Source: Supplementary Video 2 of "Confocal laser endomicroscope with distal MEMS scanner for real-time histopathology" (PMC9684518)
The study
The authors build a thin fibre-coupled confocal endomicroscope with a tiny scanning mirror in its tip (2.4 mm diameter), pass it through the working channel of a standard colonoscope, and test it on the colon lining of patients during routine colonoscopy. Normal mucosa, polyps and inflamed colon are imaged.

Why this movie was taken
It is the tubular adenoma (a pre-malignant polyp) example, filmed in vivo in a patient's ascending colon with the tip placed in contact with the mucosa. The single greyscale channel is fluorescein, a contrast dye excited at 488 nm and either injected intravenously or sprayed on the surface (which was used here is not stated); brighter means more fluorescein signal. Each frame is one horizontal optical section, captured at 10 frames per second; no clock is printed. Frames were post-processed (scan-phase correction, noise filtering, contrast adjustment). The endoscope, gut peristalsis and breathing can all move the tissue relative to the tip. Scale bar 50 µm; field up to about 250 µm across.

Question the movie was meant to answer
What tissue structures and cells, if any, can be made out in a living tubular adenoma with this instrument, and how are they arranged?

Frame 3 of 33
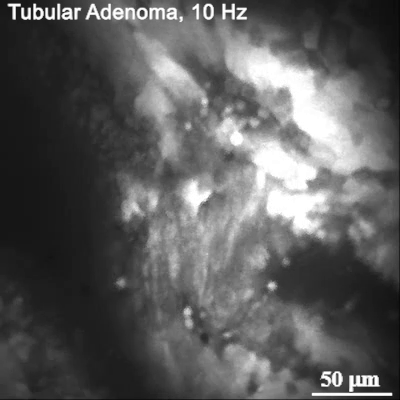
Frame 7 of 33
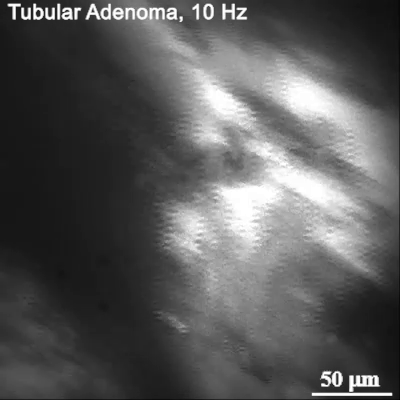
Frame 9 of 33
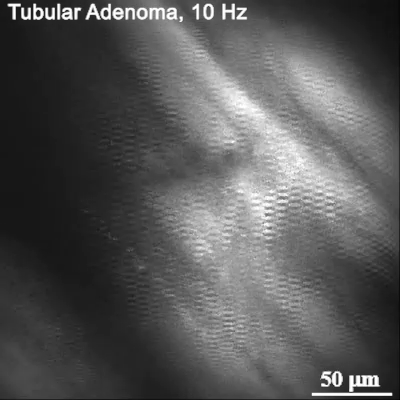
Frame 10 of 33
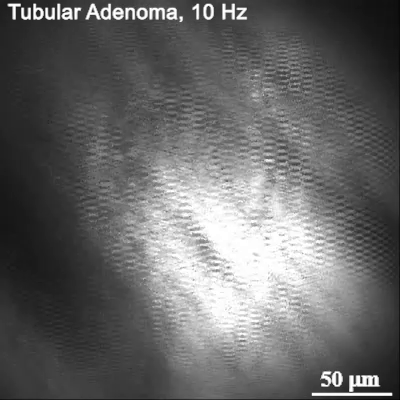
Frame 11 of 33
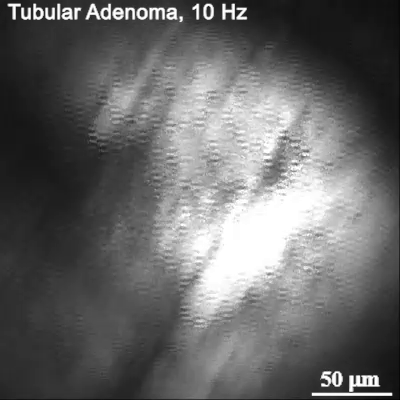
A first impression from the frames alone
The grip-and-slip cycle is nearly regular, at a rate that suggests a pulse-like drive rather than breathing or peristalsis. Seen: the tissue is sharpest at about frames 3-4, 8, 13, 18 (partly), 24, 28 and 32, so holds recur every 0.4-0.6 s. Similar scenes return after a longer interval: the strand field at frame 8 probably again at 18 (1.0 s), and the gap-and-wedge field at 24 again at 32 (0.8 s). The diagonal smear of frame 25 is closely repeated in frame 33 (0.8 s), after the same field. Inference: if holds are the turning points of a to-and-fro motion, two holds make one cycle of about 0.8-1.0 s, or roughly 60-75 per minute. Established: that is a normal resting heart rate, while breathing and colonic contractions are much slower. My notes named peristalsis, breathing and the endoscopist but never arterial pulsation. Only about three to four cycles are present, the movement directions vary, and a friction stick-slip rhythm or hand movement could give the same timing.

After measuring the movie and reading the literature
Gut polyp jerks past endoscope; heartbeat unproven
In this 3.3-second film of a living colon polyp the view sharpens about every half second, and once swings out and most of the way back in 0.8 seconds, but with no pulse recording and only one such swing the film cannot say whether the heart, the operator's hand or sticky contact drives it.

What drives the motion cannot be tested here: there is no ECG, pulse, breathing trace, clamped scope or phantom. What follows is about movement that can be seen in one 33-frame movie of a tubular adenoma.

Sharp views recur. Seven sharpness peaks fall at frames 4, 8, 13, 18, 24, 28 and 32, whatever the threshold or spatial scale. Each frame takes 100 ms, so a sharp frame means slow relative motion, and no frames are duplicated. The spacing is more even than two simple nulls give (P 0.005-0.007), borderline against a null with a dead time (P 0.047), and unremarkable if slips cannot recur within 0.4 s (P 0.31).

The first reader's inference was that holds are turning points, so two make a cycle. Of the six peaks after the opening hold, two are well-registered reversals (28 and 32), two may be (8 and 13, on weak links), one is a right-angle corner (24) and one is passed straight through (18; 2-7 degrees). Frame 18 sits inside a 182 um one-way sweep. The scene of frame 8 does return there (match 0.49, null maximum 0.44), but in transit. Without it the intervals are 4, 5, 11, 4, 4.

One excursion is clear: about 110 um out from frame 24 to 28, about 85 um back by 32, ending some 37 um from its start, in 0.8 s. That fits a resting pulse, and equally a hand or scope oscillation.

None of four other movies, from other patients, has so even a rhythm (CV 0.40-1.01 against 0.17). Three would have revealed a 10 um sinusoid at 1.0-1.5 Hz in 76-100% of trials; the fourth would not. Components near 0.78-0.97 Hz in two movies do count for a slow pulse.

My preferred cause, untested, is scope or hand movement with recoil and contact friction, because direction, distance and dwell vary. The reversal at 28 argues against pure one-way stick-slip.

The paper blames endoscope movement, respiration and peristalsis; keyword searches found no heartbeat or displacement data. Its Fig 4b is the frame-28 view, the reversal point. Figs 2 and 3 and the supplement text add no motion timing; Fig S1 could not be displayed. Heartbeat as a source of image shift at 10 fps Lissajous endomicroscopy is already in print (PMC8433427).

So the sharpness rhythm is real, the cycle claim is one event, and the pulse reading remains open and unlikely.

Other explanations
Cardiac or arterial drive, about 15%. For: one swing of 0.8 s (75/min, a resting rate); recurrence of scenes at 0.8-1.0 s; reversals at 28 and 32, possibly 8 and 13; sharpness spacing unusually even by two of three nulls in a check and borderline in the third; 0.78-0.97 Hz velocity components in two other movies. Against: 1 complete swing; 24 a corner, 18 a mid-sweep frame, so two holds do not make one cycle throughout; 3 movies sensitive to a 10 um sinusoid show no dominant 1.0-1.5 Hz line. A pulse is not sinusoidal, so this is partial evidence.
Rhythmic operator or scope oscillation at 1-2 Hz, about 25%: fits the changing direction and the reversal; cannot be separated here.
Breathing or peristalsis alone, about 3%: too slow for 0.4 s reversals (established knowledge); may supply drift.
Recording artefact, about 2%: no duplicates in this movie, kHz scanner frequencies. Author selection of the clip is possible and untestable. The 20 fps movies have a duplicate every sixth frame.

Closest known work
Nearest, opened (passages): PMC8433427, handheld Lissajous confocal endomicroscope at 10 fps in a living animal, says the image tends to shift slightly 'due to the animal's heartbeat or breathing'. Same: scan type, frame rate, heartbeat named as a motion source. Differs: animal not patient, slight shift, no frequency in the passages. Left as new: only a description of one ~100 um, 0.8 s swing and the uneven hold sequence in a human adenoma; a cardiac cause is not shown.
PMC3543396, opened (passages): mouse intravital imaging including myenteric plexus; frames corrupted by cardiac, respiratory and muscular motion are removed.
PMC6906443, opened (passages): mouse colon window; motor patterns and breathing spikes.
PMC5953980, opened (passages): robotic endomicroscopy on bench; contact force and static friction.
PMC8116667, PMC7040435, PMC12671177: seen in search results only. Search covered 8 queries of openly licensed titles and abstracts.

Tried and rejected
Variance of Laplacian as sharpness: inflated by the scan comb (blurred frame 10 scores highest); replaced. One trajectory for all 33 frames: links 9-11 and 14-15 too weak (NCC 0.45-0.51). My first draft called frame 24 an x turning point; withdrawn after measuring turn angles (86-105 deg). Sharpness spectrum as proof of rhythm: P 0.107 under renewal. Cross-movie absence as evidence: kept only for the 3 movies that passed the injection test, and only for 1.0-1.5 Hz. Opening Fig S1: refused by the tool.

